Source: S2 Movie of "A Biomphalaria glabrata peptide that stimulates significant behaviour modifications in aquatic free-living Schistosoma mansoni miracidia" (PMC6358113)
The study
The authors look for substances released by the freshwater snail Biomphalaria glabrata that may affect the swimming of miracidia, the free-swimming larvae of the parasite Schistosoma mansoni. They test snail mucus, snail-conditioned water (SCW), its fractions and synthetic peptides.

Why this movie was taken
It tests B. glabrata (strain BB02) SCW passed through a 0.45 μm filter, lyophilised, and resuspended (1 mg of extract) in pH-neutral water. About 30 miracidia (Puerto Rican strain, about 2 h after hatching) swim in spring water in a Petri dish; in the standard assay 2 μl of test solution is added to the central area. Single-panel, unstained view on an inverted microscope, labelled "Filtered SCW". The caption says after addition; whether the moment of addition is included is unsure. The paper notes that the pipette tip shadow can appear in this view. Recorded at 25 frames per second, shown at 2x speed; no clock or scale bar is visible in the supplied frames. Stated field of view 2.500 × 1.875 mm.

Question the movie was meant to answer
Does filtered SCW affect the number, position or swimming of miracidia in the field, and if so, how?

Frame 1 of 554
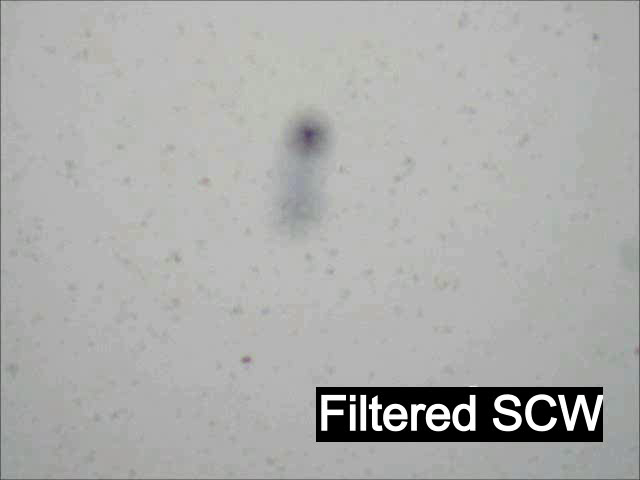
Schistosoma mansoni miracidia are free-swimming larvae, roughly 150 μm long, driven by the beating cilia on their epidermal plates. They do not feed, so they live on stored glycogen and have only hours to find a Biomphalaria snail. From other work, they swim fast in fairly straight paths in plain water. When they sense host molecules, probably through sensory endings concentrated at the anterior end, they turn more often and circle back, which keeps them near the source. Here the larvae are about 2 h old and should be vigorous. Filtration of the SCW removes particles and most bacteria, so any response should come from dissolved or very small snail-derived material. Larvae could accumulate by turning back within the plume or by slowing there, and their tracks should distinguish the two.

At this moment no miracidium can be identified with confidence in the central field, consistent with about 30 larvae spread thinly through a dish much larger than this view. The blurred dark spot with a paler extension spans nearly 0.5 mm, too long for one larva. It is probably an out-of-focus mark on the dish, since other movies of this assay show a similar inked mark near the centre, so it says nothing about whether SCW is present. A faint patch at one margin might be an out-of-focus larva. One still frame cannot show swimming or a response.

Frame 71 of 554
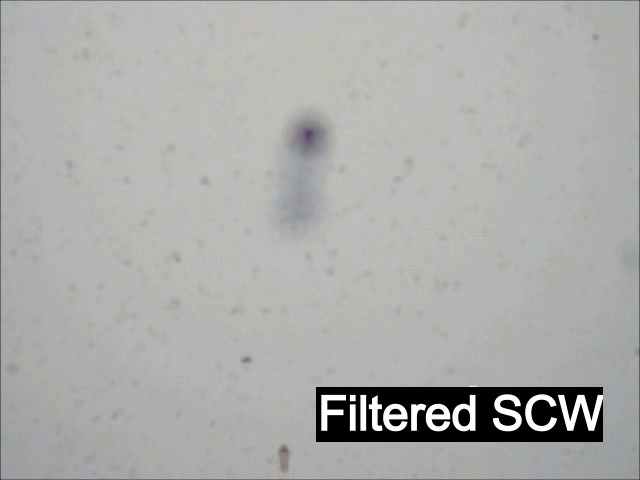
Miracidia are now swimming through the field, but almost all as brief transits. Two out-of-focus larvae cross within a fraction of a second of each other, one covering the whole 2.4 mm width in about 0.65 s, and a third, sharper larva follows a nearly straight course along one side of the dark mark. All three travel at about 4 mm/s at the stated playback speed, which is full ciliary drive, and none turns back.

A different kind of swimmer then enters at the margin beyond the mark. Its broader end, normally the anterior, points inward, and it has advanced only about 0.07 mm in its first second in view. It stays in view throughout, so it is one animal creeping, not several passing.

No accumulation is visible, and no pipette has appeared, so this is probably baseline swimming. The dark mark and the faint marginal patch stay fixed, so neither is a larva.

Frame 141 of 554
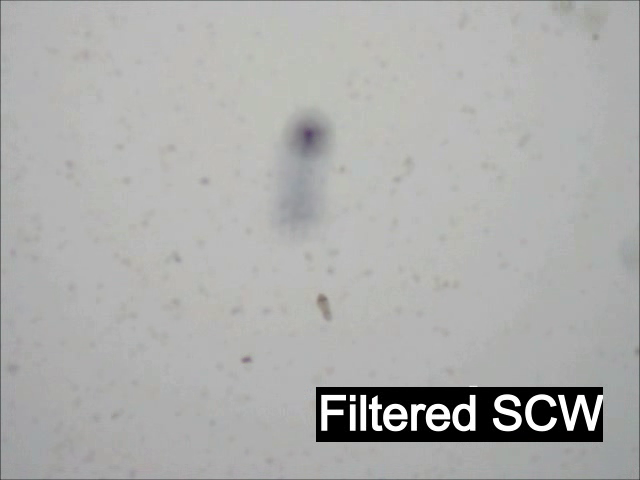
One miracidium is moving through the field unusually slowly, propelled forward by its cilia but covering only about 0.1 mm/s, or roughly one body length per second at the stated playback speed. It is the larva that entered at the margin, and it advances steadily with its broad anterior end leading, along a gentle arc toward the dark mark. It shows no tight circling or reversal, so slowing, not turning back, is what keeps it in view.

Its neighbours behave very differently. About seven other larvae cross during this interval, some sharp and some blurred at other depths, most at 2.5 to 4 mm/s on nearly straight paths that last well under a second. Up to four animals are briefly in view at once, which shows how far the count can rise by chance.

No pipette has appeared and the fast larvae are not slowed, so there is nothing to link the creeping to SCW. Weakness or contact with a surface explains it as well. One animal cannot settle this.

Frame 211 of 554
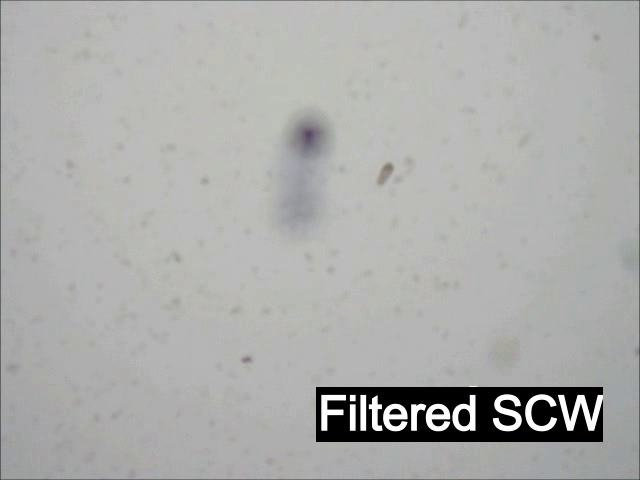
The slow miracidium stays under ciliary propulsion and steers as it goes, so it is neither paralysed nor drifting. It keeps its broad anterior end forward at roughly 0.1 mm/s, or one body length per second at the stated playback speed, with a slight decline after it passes the dark mark. It first nears the pale end of the mark, then swings to the other side by about 60° over a few seconds and moves away, and at the end it bends partly back. This is a shallow S-shaped path, not a circle or reversal, so the reduced speed still explains its long stay.

The bend could reflect uneven ciliary beating or a sensory response. Other larvae keep passing at full drive: one crosses about 2 mm of the field in half a second at roughly 4 mm/s without turning, and one that was near the far corner leaves on a similar nearly straight course. One pale, rounded blur, possibly a larva at another depth, appears late. Only one larva stays, and it stays because it is slow, so accumulation is not shown.

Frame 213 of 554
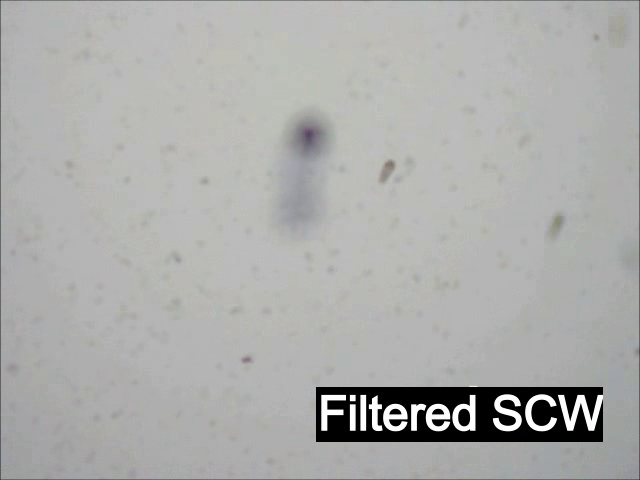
A second miracidium is cruising at full ciliary drive while the slow larva continues to creep, so the reduced speed is not shared by all larvae here. The pale, rounded blur noted last time is now confirmed as a swimming larva: it covers about 0.5 mm in two nearly equal, almost straight steps and sharpens into an elongated body aligned with its path as it rises or sinks toward the focal plane. At the stated playback speed that is roughly 3 mm/s, the brisk swimming expected in plain water. The slow larva moves only about 10 μm in the same time, still broad end first.

The contrast argues against a dish-wide cause such as cold. No pipette has appeared, so individual weakness or surface contact is a likelier explanation than SCW reaching only one of them. Another faint blur near a far corner may be a third larva. The fast one shows no turn-back yet.

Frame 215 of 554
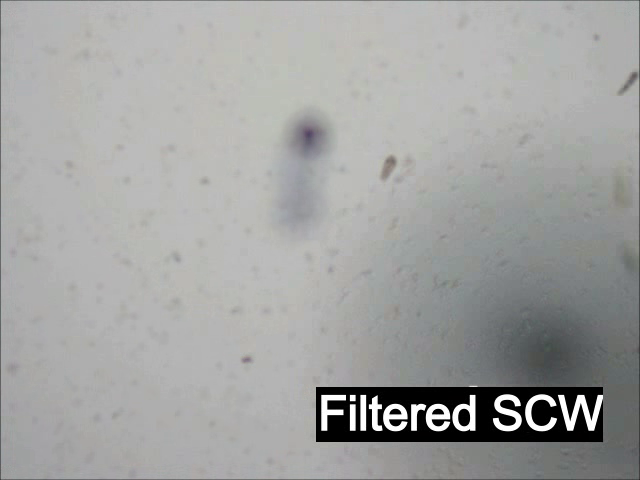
The slow miracidium's creeping now clearly belongs to the period before treatment. A broad, diffuse shadow over a millimetre wide falls across part of the field within one frame, much too large and abrupt for a larva, and is probably the pipette arriving above the dish. The swimming so far is therefore a baseline, although release of liquid is not yet visible.

In that baseline, two larvae cruise at full ciliary drive. The fast larva covers about 0.6 mm with only a slight bend and reaches the margin without turning back. The faint corner blur is confirmed as a third larva, moving almost straight in roughly the opposite direction at a similar speed, about 4 mm/s. These opposed courses show no shared attraction and no common current carrying them. The slow larva moves only about 10 μm, so weakness or surface contact becomes the likelier explanation.

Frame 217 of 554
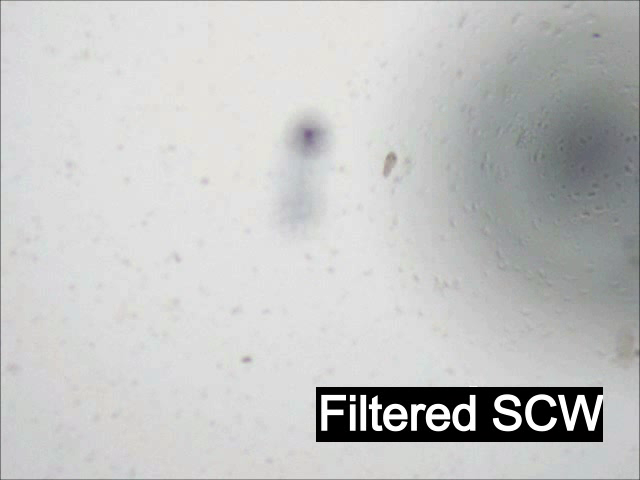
The miracidia have not visibly changed their swimming as the pipette passes overhead, so this still reads as baseline or the very first moment of exposure. The broad shadow sweeps to the central area and then toward one side while the older dark spot stays put, which strengthens its identification as the pipette. Delivery could fall within this brief pass, but no release can be seen.

The larva that had reached the margin leaves the field without turning back. The oppositely directed larva keeps full ciliary drive along the margin, covering about 0.6 mm in two nearly equal, straight steps, or roughly 3 mm/s at the stated playback speed. A fainter blur near its path may be another larva. The creeping larva advances only about 10 to 15 μm, broad end first, and is not swept aside, so no strong flow is evident around it. Sensing, turning or slowing would probably need SCW to diffuse or mix to the larvae, and so a longer look.

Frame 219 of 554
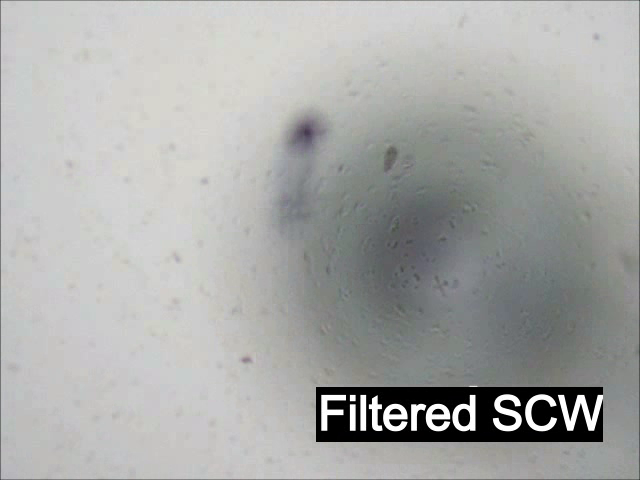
The miracidia show no response yet, although the pipette may now be reaching the water above them. The shadow's single dark core splits around a paler gap, and the older dark spot distorts slightly. The tip or a falling drop has perhaps bent the water surface, so this could be the moment SCW goes in, but the release itself cannot be seen.

The larva running along the margin covers another 0.3 mm in a nearly straight step, keeping its full ciliary drive, and is then out of view, without turning back. A fainter blur on its side of the field hardly moves, so it is not cruising and may not be a larva.

The creeping larva advances about 20 to 25 μm, broad end first. Specks around it stay put, so its own cilia, not a current, carry it. This is slightly more than before, but too brief to call acceleration. Any dissolved cue delivered at the surface would still need to mix down to it.

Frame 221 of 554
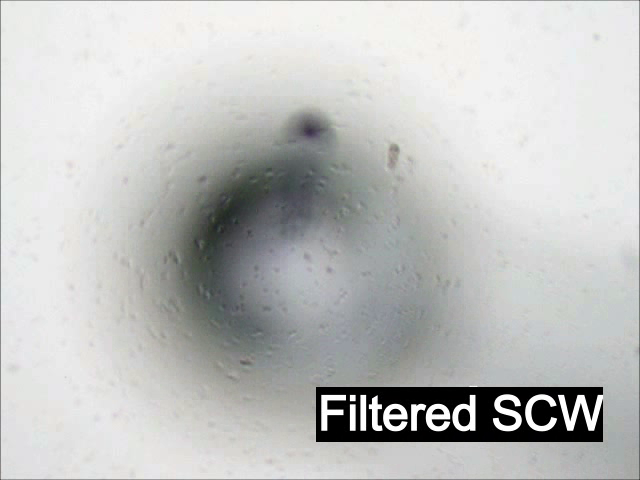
The miracidia still show no response, though delivery of the SCW now looks likelier. The pipette shadow moves across the centre and hardens into a dark ring around a bright core, as if the tip or a hanging drop were bending the water surface like a lens. The older dark spot shifts and then nearly returns, while specks at the larva's focal level stay put. That spot is therefore probably a mark on the dish seen through the bent surface. The many specks that stand out inside the ring are probably the ones already scattered through the field, brought out by the changed light, and not released snail material, since particles that size would not pass a 0.45 μm filter.

The creeping larva advances about 15 μm, broad end first, matching its earlier pace, so last time's slightly longer step was not the start of an acceleration. It is neither pushed aside nor startled. No cruising larva is clearly in view, but with so few animals, that absence over a fraction of a second does not show repulsion.

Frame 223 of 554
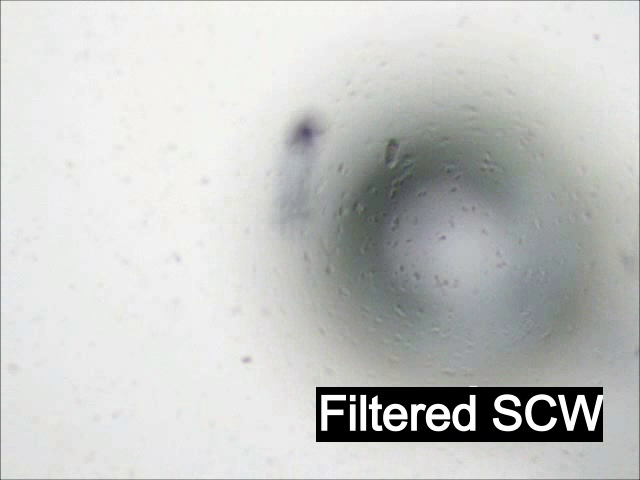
The miracidia still show no response, and the creeping larva keeps its usual pace even as the pipette's shadow rim falls across it. It advances about 15 μm, broad end first, or roughly 0.1 mm/s at the stated playback speed, with no sharp turn or stop. Its darker, more outlined body reflects the changed lighting rather than a contraction. Miracidia are known to be light-sensitive, so shading could alter their swimming, but none of that is evident in this fraction of a second.

The dark ring shifts by about 0.6 mm while the larva and a nearby in-focus speck are not carried with it, so the pipette or bent surface is moving without a strong current at their level. Specks stand out beneath the ring as others fade, as expected if the changed light reveals particles that were already there and not released ones. The faint marginal blur stays put and is probably not a cruising larva. SCW release remains unconfirmed.

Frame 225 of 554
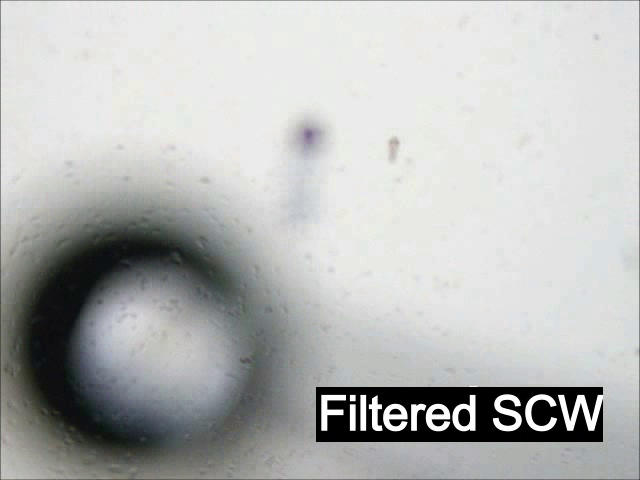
The miracidia still show no response. The creeping larva keeps its baseline ciliary drive, advancing another 10 to 15 μm broad end first without flinching or turning as the pipette's shadow leaves it. It regains its earlier look in full light, which confirms that its darkening came from lighting.

The ring moves more than 1 mm toward a corner and becomes blacker, as if the water surface were more strongly curved. An in-focus speck in its path shifts only briefly and then returns, so refraction explains this better than flow. SCW release is still not visible.

If SCW is entering here, it lies about 1 mm from the larva. Diffusion alone would probably take many minutes to carry small molecules that far, and longer for peptides, so early exposure would depend on stirring or on larvae swimming into the plume. With no cruising larva clearly in view, neither attraction nor repulsion can be judged.

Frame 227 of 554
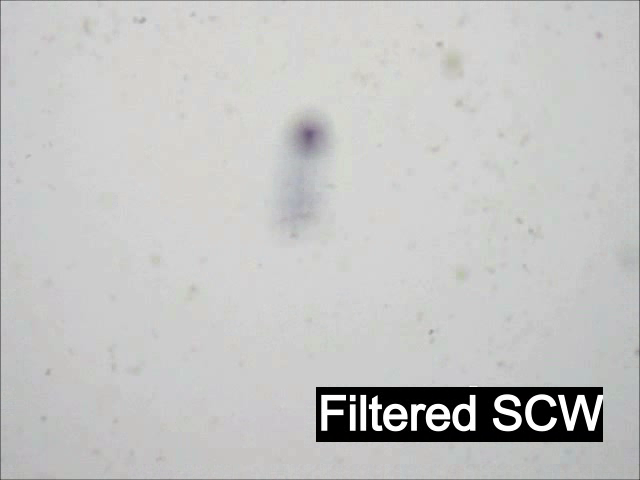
The miracidia give no readable response here: the creeping larva is lost from view, and its disappearance is not behaviour. At about 0.1 mm/s it could not swim out of the field in one recorded frame, and the surrounding specks are replaced just as abruptly, at the moment the pipette shadow turns into a dark tip with a shaft. The dark spot and the faint marginal patch keep their places and their blur, so neither the dish nor the focus has shifted. The water itself has probably been displaced as liquid was pushed in, carrying the larva and the specks away, although a cut in the footage cannot be excluded.

The new specks then shift together by nearly 0.1 mm, as expected of water still moving over a still dish. The small pale blurs move with them, so none of them is cruising, although a slow larva out of focus could be carried the same way.

The pipette is gone at the end, so SCW addition is probably finished, and this stirring is the best sign of its release. It would also mix the SCW far faster than diffusion. The empty field gives a starting point for counting arrivals, not evidence of repulsion.

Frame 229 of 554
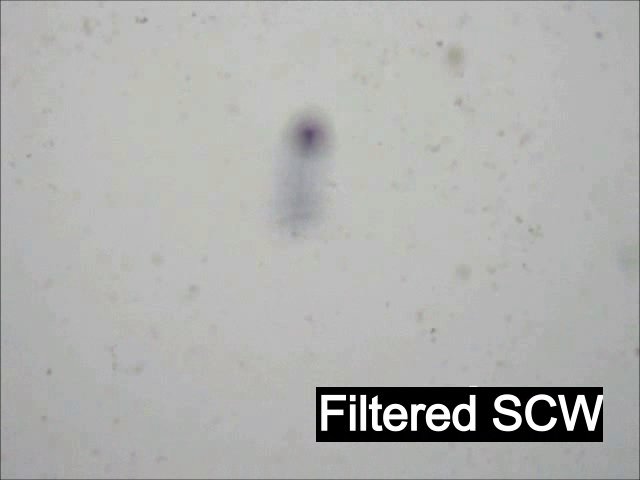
No miracidium can be identified with confidence here, so attraction, slowing and turning back all remain untested just after the probable SCW addition. At the roughly 3 to 4 mm/s of the earlier cruising larvae, an animal would cover about 0.5 mm or more in this interval, and nothing in the field does so. The specks now shift by less than 10 μm, far less than before, so the water stirred by the pipette has nearly settled and any new larval movement should be easier to read.

One of the pale, rounded blurs drifts about 25 μm relative to those specks, while the other stays nearly still. The first probably lies at another depth, and it could be carried by residual water motion or be a slow larva out of focus. The dimmer field probably reflects changed lighting or camera exposure, not material released by the snail extract. With about 30 larvae in the dish, a momentarily empty field is not evidence of repulsion.

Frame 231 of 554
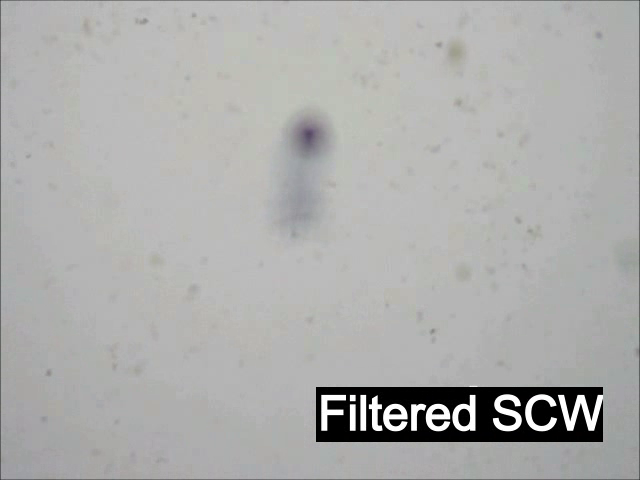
No miracidium can be identified with confidence, so the larvae's response to the probable SCW addition remains unread. The interval represents only about 0.16 s of real time, but a larva at full ciliary drive would still have covered roughly 0.5 mm, and nothing in the field makes such a step.

The in-focus specks have now essentially stopped, so the stirred water has settled at their level. One pale, rounded blur still moves about 20 μm, close to its previous step, while the other stays in place. Its pace, roughly 0.1 mm/s, matches that of the earlier creeping larva, so a slow miracidium at another depth is a real possibility. It shows no elongated body or leading end, though, and debris carried by lingering water motion is not excluded. A flow should fade over the next seconds, whereas a larva would keep going or steer. The continuing lack of clear larvae over so short a time is not evidence of repulsion.

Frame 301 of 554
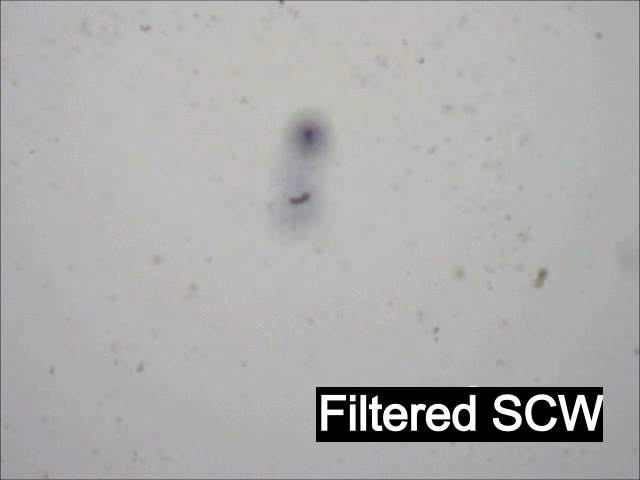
Miracidia are again active in the central field, and their swimming has changed: they turn repeatedly where earlier larvae ran straight. The first arrivals come about a second after the probable SCW addition and bend sharply within a few steps. Before addition, cruising larvae rarely changed direction by more than about 10° from one frame to the next. Now turns of 60° or more are common, and speeds have dropped well below the earlier 4 mm/s.

One sharply focused, flexed larva then stays beside and across the dark mark for the last 3 s of the interval. It can be followed from frame to frame, looping at roughly 0.8 mm/s within a patch about 0.7 mm across, so it is one animal held by turning and not several trading places. No fast larva stayed longer than about 0.7 s before.

The pale blur suspected of drifting becomes elongated and keeps its 0.1 mm/s to the margin after the specks have stopped, so it is a slow larva, possibly the earlier creeping one displaced. The other blur is probably debris. Two to three larvae are usually visible, against one before. Dissolved snail cues could be raising turning through sensory control of cilia and body-wall muscle, although handling could contribute.

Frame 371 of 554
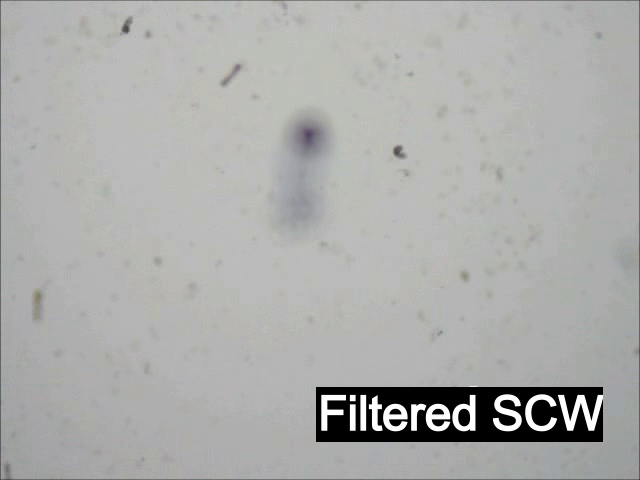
One miracidium is now clearly held near the dark mark by turning back. It can be followed from frame to frame throughout: the larva that was looping across the mark moves just beside it and stays there for the whole 5.6 s. Over about 3 s it swims some 3.4 mm yet ends less than 0.1 mm from where it began, circling at about 1 mm/s inside a patch roughly 0.4 mm across. In the last second and a half it bends further, into hooks and finally a tight C, and its progress slows. Cilia are probably still driving it while body-wall muscle holds the bend, so it spins on the spot.

Other larvae respond differently. One turns repeatedly and pirouettes toward the far side of the field before leaving, one almost stops near a corner for about a second, and others cross at 2 mm/s or more with frequent bends.

Three larvae are present on average, with two to five at any time, compared with about one before addition. Dissolved snail cues are probably raising turning through sensory control of cilia and body-wall muscle. Filtration would leave such molecules in, but handling disturbance could contribute. The retention is real for one animal, and accumulation of many is not yet shown.

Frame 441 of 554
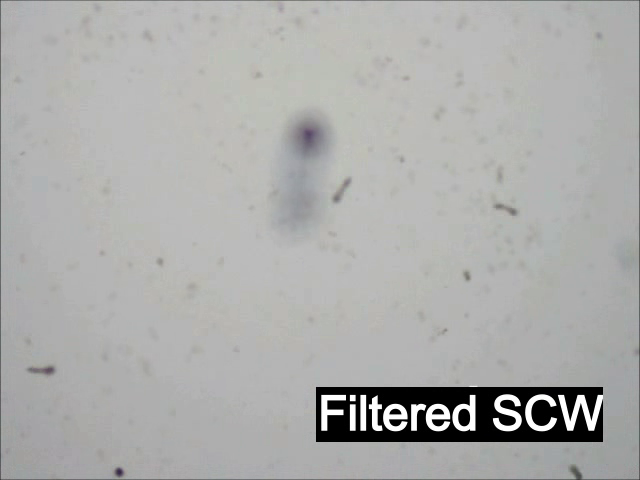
The curled miracidium goes on circling and only slowly drifts away from the dark mark. It can be followed for almost 3 s, spinning and folding between C, U, hook and dot-like forms while its body advances at only about 0.5 mm/s, and it ends some 0.8 mm from where it started. Counting from its first loops across the mark, this one animal has stayed within about 1 mm for roughly 11 s, where an earlier cruiser would have crossed the whole field in less than one. Turning therefore does retain it, though loosely and not at a fixed point. Its identity is lost when several larvae meet beside the label. A bent larva that then barely moves there for about 2 s may be the same one.

Other larvae behave less extremely. Most are extended, some with a narrow waist, and swim at about 2 to 3 mm/s with sharp changes of course, including one that makes wide loops around the central field. Two dark, rounded bodies late on are probably larvae pitched end-on. Body-wall muscle is probably bending larvae while cilia drive them, consistent with a response to dissolved snail cues, although the stirring during addition remains an alternative.

The number visible falls briefly to one, then recovers to about five as others arrive, so occupancy is not yet steady.

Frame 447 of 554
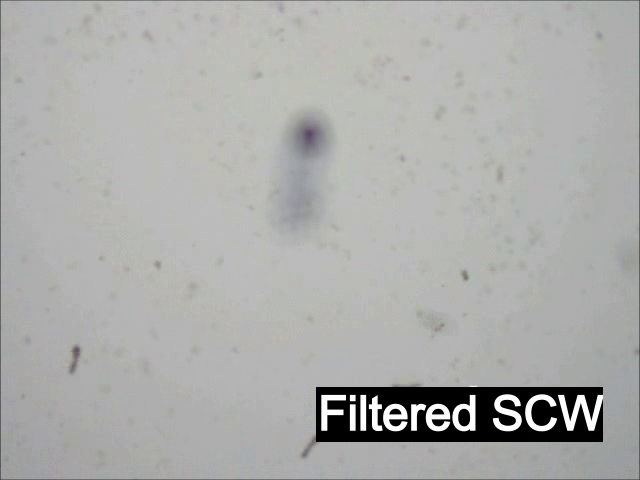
The miracidia are now turning sharply while mostly keeping their ciliary drive, unlike the nearly straight cruising before the probable SCW addition. The larva beside the dark mark zigzags away over about 0.5 s of real time. Most of its steps match 2 to 3 mm/s, somewhat below the earlier 4 mm/s, but one shortens to about 60 μm as its body swings round, then it speeds up again and is probably lost behind the label. Another larva goes from elongated to a dark dot to a pale blur while changing course. This is too quick to suggest contraction alone, so it is probably pitching end-on and changing depth.

A third larva is slow, about 0.3 mm/s, and swings its broad anterior end through roughly 70°. Fast zigzagging and slow pivoting therefore occur side by side, so the larvae are not all responding to the same degree.

Frequent turning fits dissolved snail cues altering steering, probably through cilia and muscle, though handling remains possible. About five larvae are visible, up from the recent low, but over half a second this does not show lasting accumulation.

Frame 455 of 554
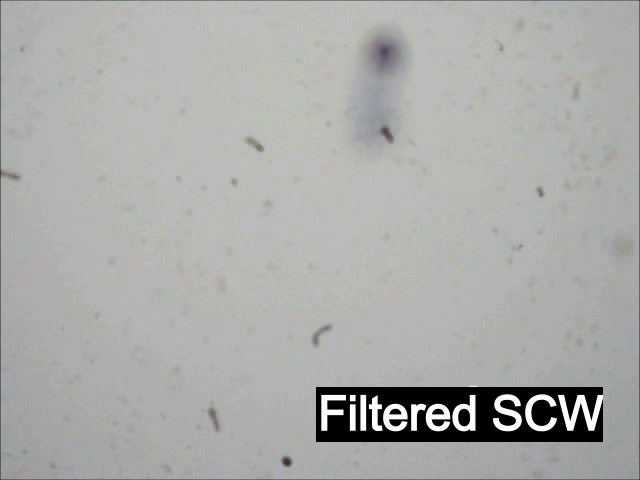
The miracidia now mix fast swimming with tight turning. Part of each apparent displacement comes from the view moving about 0.4 mm across the dish, so I read tracks relative to the specks. On that basis, one larva straightens out and cruises at about 2 to 3 mm/s on a nearly straight course. Another slows briefly at one sharp bend, then speeds up and bends again. A third probably arrives fast, folds into a C, then a U, and loops within about 0.12 mm for some 0.3 s. This resembles the earlier circling larva, and fits body-wall muscle bending the larva while cilia keep driving it.

Six or seven larvae are visible, more than before. However, the moved view may have brought some in, so this is not clean evidence of accumulation. Dissolved snail cues could explain the turning, but not every larva shows it.

The dark mark moves with the specks by the same amount, which confirms that it belongs to the dish.

